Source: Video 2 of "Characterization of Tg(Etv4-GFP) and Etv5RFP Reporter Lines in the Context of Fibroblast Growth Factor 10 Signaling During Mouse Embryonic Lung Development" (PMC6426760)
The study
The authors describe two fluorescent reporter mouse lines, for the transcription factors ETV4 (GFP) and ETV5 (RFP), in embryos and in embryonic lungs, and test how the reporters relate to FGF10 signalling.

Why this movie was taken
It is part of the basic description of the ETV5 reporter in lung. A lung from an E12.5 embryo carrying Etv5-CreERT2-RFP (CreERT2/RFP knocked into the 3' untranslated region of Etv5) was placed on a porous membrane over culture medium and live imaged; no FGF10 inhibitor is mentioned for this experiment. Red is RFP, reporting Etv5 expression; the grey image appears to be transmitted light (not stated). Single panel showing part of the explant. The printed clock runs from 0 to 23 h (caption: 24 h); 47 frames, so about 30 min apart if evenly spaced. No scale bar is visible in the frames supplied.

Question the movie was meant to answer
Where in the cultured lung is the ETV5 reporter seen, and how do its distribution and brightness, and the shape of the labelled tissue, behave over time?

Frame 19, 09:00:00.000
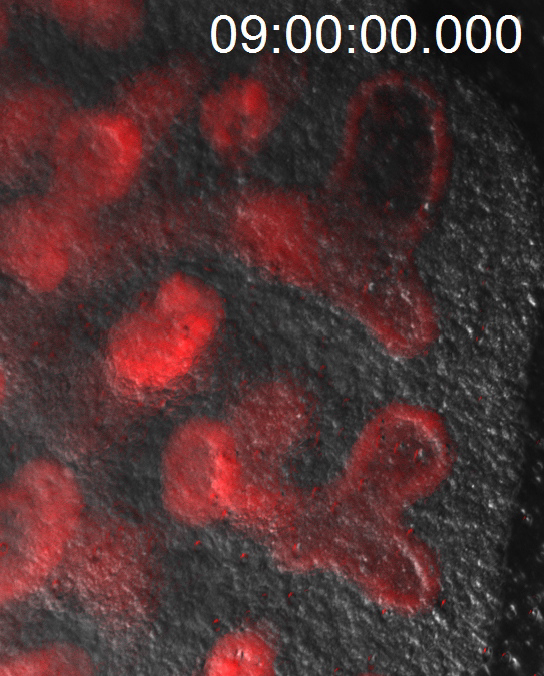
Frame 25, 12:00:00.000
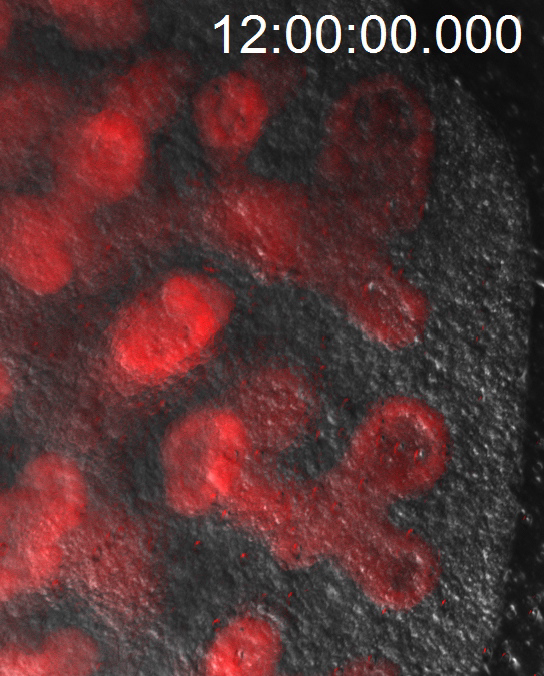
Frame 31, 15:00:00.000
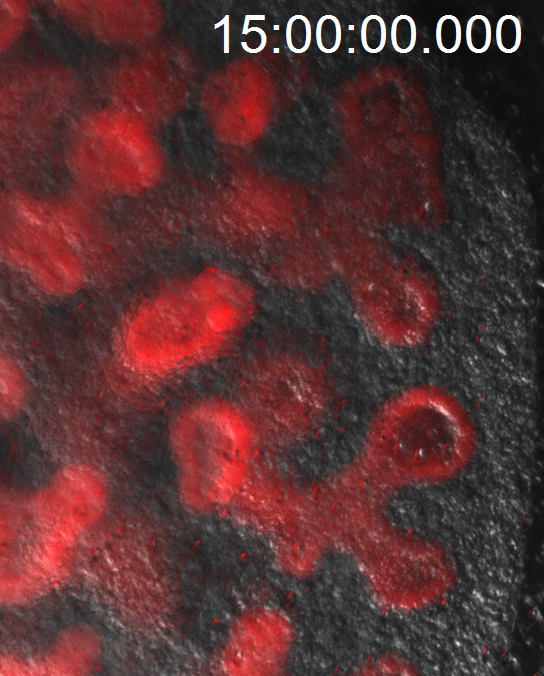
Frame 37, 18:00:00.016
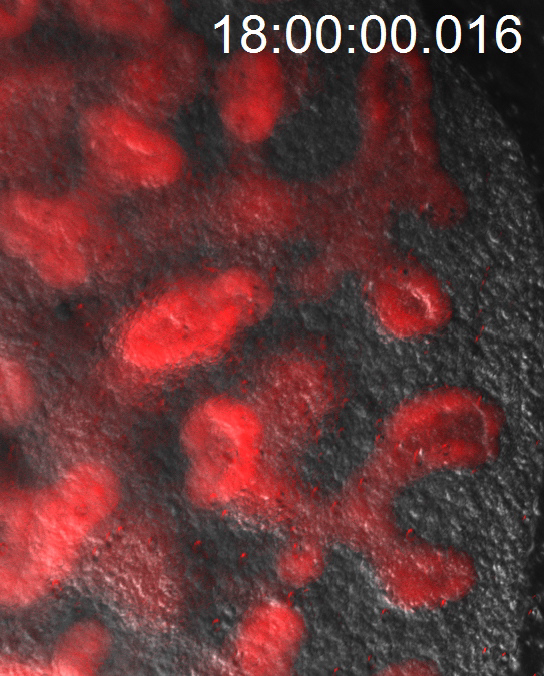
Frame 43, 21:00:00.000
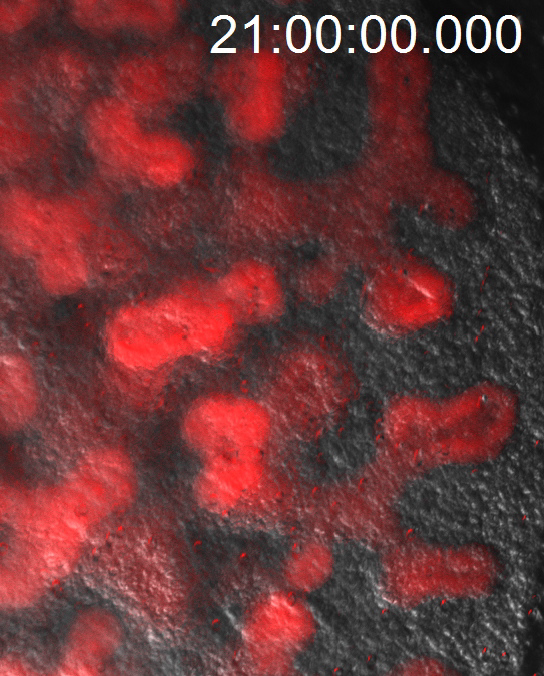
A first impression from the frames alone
Uneven RFP and a shallow notch mark the future cleft side many hours before the hourglass. The frames show a fairly sharp bright RFP band on the margin-facing side of this bud from about 7-11 h, with the other side paler. A small indentation is already visible on the paler side near 9.5-10.5 h. The deep one-sided cleft of 18-23 h forms on that same paler side, while the bright side barely indents. Inference: the cleft side may be chosen about 10 h early, with low Etv5 or a local constraint marking it. The bright band may instead be a fold or overlapping stalk epithelium, which would raise RFP without more expression per cell.

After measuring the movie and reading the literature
Early shallow dent; paleness does not reliably predict
In one cultured mouse lung bud a faint edge dent, clearly above measuring error only from about 14 hours, deepens into a one-sided cleft on the bud's paler side, but a second bud in the same movie clefts on its brighter side, so a pale side is not a dependable sign of where the cleft will form.

A lung bud divides by flattening and then folding in at a cleft. The first reader saw an interior bud bright on its margin-facing side, with a small dent on the pale side hours before a deep cleft formed there, and asked whether low Etv5 marks that side in advance. The tests that could settle this (optical sections, a constitutive marker, cell tracking, many buds) cannot be run on this movie.

Two checks went against a strong reading. Edges where no cleft was scored give dents of up to 4.0 pixels by the same method, so the 2-3 pixel dent at 9.5-12 h is not significant by size. It is above that level from 14 h, reaching 7-8 pixels at 17-18 h and 22 at 23 h. Its persistence and continuous position back to 9.5 h still favour a real early dent in this 1 bud. Second, I expected the bright side to be overlap with the stalk or a dim neighbour. The extra brightness is about the size of the signal just outside (0.86-1.24 times), but after removing the shared rise over time the two do not correlate significantly (rho 0.19, p=0.33). Geometry remains the more likely cause, not a shown one. The bright side is present from 1 h, so it is not an event of 7-11 h.

Does a pale side predict the cleft? Of 2 RFP buds scored, 1 fits and 1 does not: the upper-left bud is bright on its upper-right wall at frames 17-21 and later clefts there. In the ETV4-GFP movie, 2 of 2 buds measured cleft inside their bright crescent. The rule fails as a general statement, on a very small count.

A narrower idea survives weakly. Before the dent, the rim at the future site was 0.82-0.88 of its shoulders in 6 of 6 frames, but the dip was gone as the dent appeared, with 4 of 12 later frames below 0.95. Both GFP buds show a local dip before or with the dent. These are unnormalised and not cell-tracked.

The paper plots one cleft region per line; RFP there rises until about 28 h and then falls, attributed to the bud becoming two. Flattening, cleft initiation and deepening are established, as is slower movement of cleft cells. What is left as new is the timing in one bud. What fixes the side is untested.

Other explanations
A) A pale, low-Etv5 side marks the cleft side. For: 1 of 2 RFP buds. Against: the upper-left bud has a bright upper-right wall (139-166 versus 52-107 opposite, frames 17-21) and clefts there by frames 37-47; in Video_1, 2 of 2 buds cleft within the bright outer crescent. About 6%. A2) A narrower local dip at the future cleft site. For: rim ratio 0.82-0.88 in 6 of 6 frames 13-18 here (partly a bright lower shoulder: the site is 0-15% below the upper shoulder); in Video_1 the top bud has GFP 67-79 at the site vs 122 and 94 at its flanks at frame 35, with a dent of only 3 px, and the lower-left bud 78 vs 112-134 at frame 25 before recovering to 115 at frames 40-48. Against: here the dip is absent (0.99-1.09 at frames 19-21) when the dent appears; in Video_1 dent and signal share a threshold, and positions are not cell-tracked; the paper's own cleft curves rise first. About 15%. B) A mesenchymal barrier on the free side: untested, plausible, about 40% as contributor. C) Real higher expression on the margin side, unrelated to cleft site: about 30%. D) The 9.5 h dent is edge noise: about 30%. E) The bud rolls and brings a groove into view: about 15%.

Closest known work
Nearest: PMC7835514 (opened, review), which gives bifurcation as arrest/dilation, flattening, cleft initiation and cleft deepening (citing Kim et al. 2015, not opened), Fgf10 lowered in clefts, fibronectin or smooth muscle as possible barriers, and dispute over smooth muscle. Same: the shape sequence. Differs: no RFP side asymmetry. Left as new: only a one-bud timing, about 9 h from a measurable dent to the deep one-sided cleft. PMC6426760 (opened, source): cleft reporter curve for one bud per line, rising then falling. PMC6156511 (opened): cleft cells move more slowly than tip cells in E12.5 lung under ERK control. PMC11364422 (opened): ERK activity increases with tissue curvature in lung epithelium. PMC5954160 (abstract only): salivary clefts by peripheral ERK and buckling.

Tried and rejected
Overlap as proven cause of the band: rejected as a claim after the detrended and row-wise tests. Late rim excess of 1.16-1.20: withdrawn, not reproduced with a moving site. Dating the dent firmly to 9.5 h: withdrawn because of null edges. Right-edge concavity: dominated by the stalk junction. Left-edge tracker after frame 39 in a check: invalid, reference window left the bud; replaced in a check. Hull depth on the upper-left bud is inflated by a neighbouring tube, so its cleft rests on images and the edge dip (20 versus 46 px on the free arm, frame 47). Video_1 lower-left concavity at frames 30-44 and many top-bud values are tracking errors at image ends. Transmitted light does not show the dent clearly. The elliptical bud was too complex to score for cleft side.

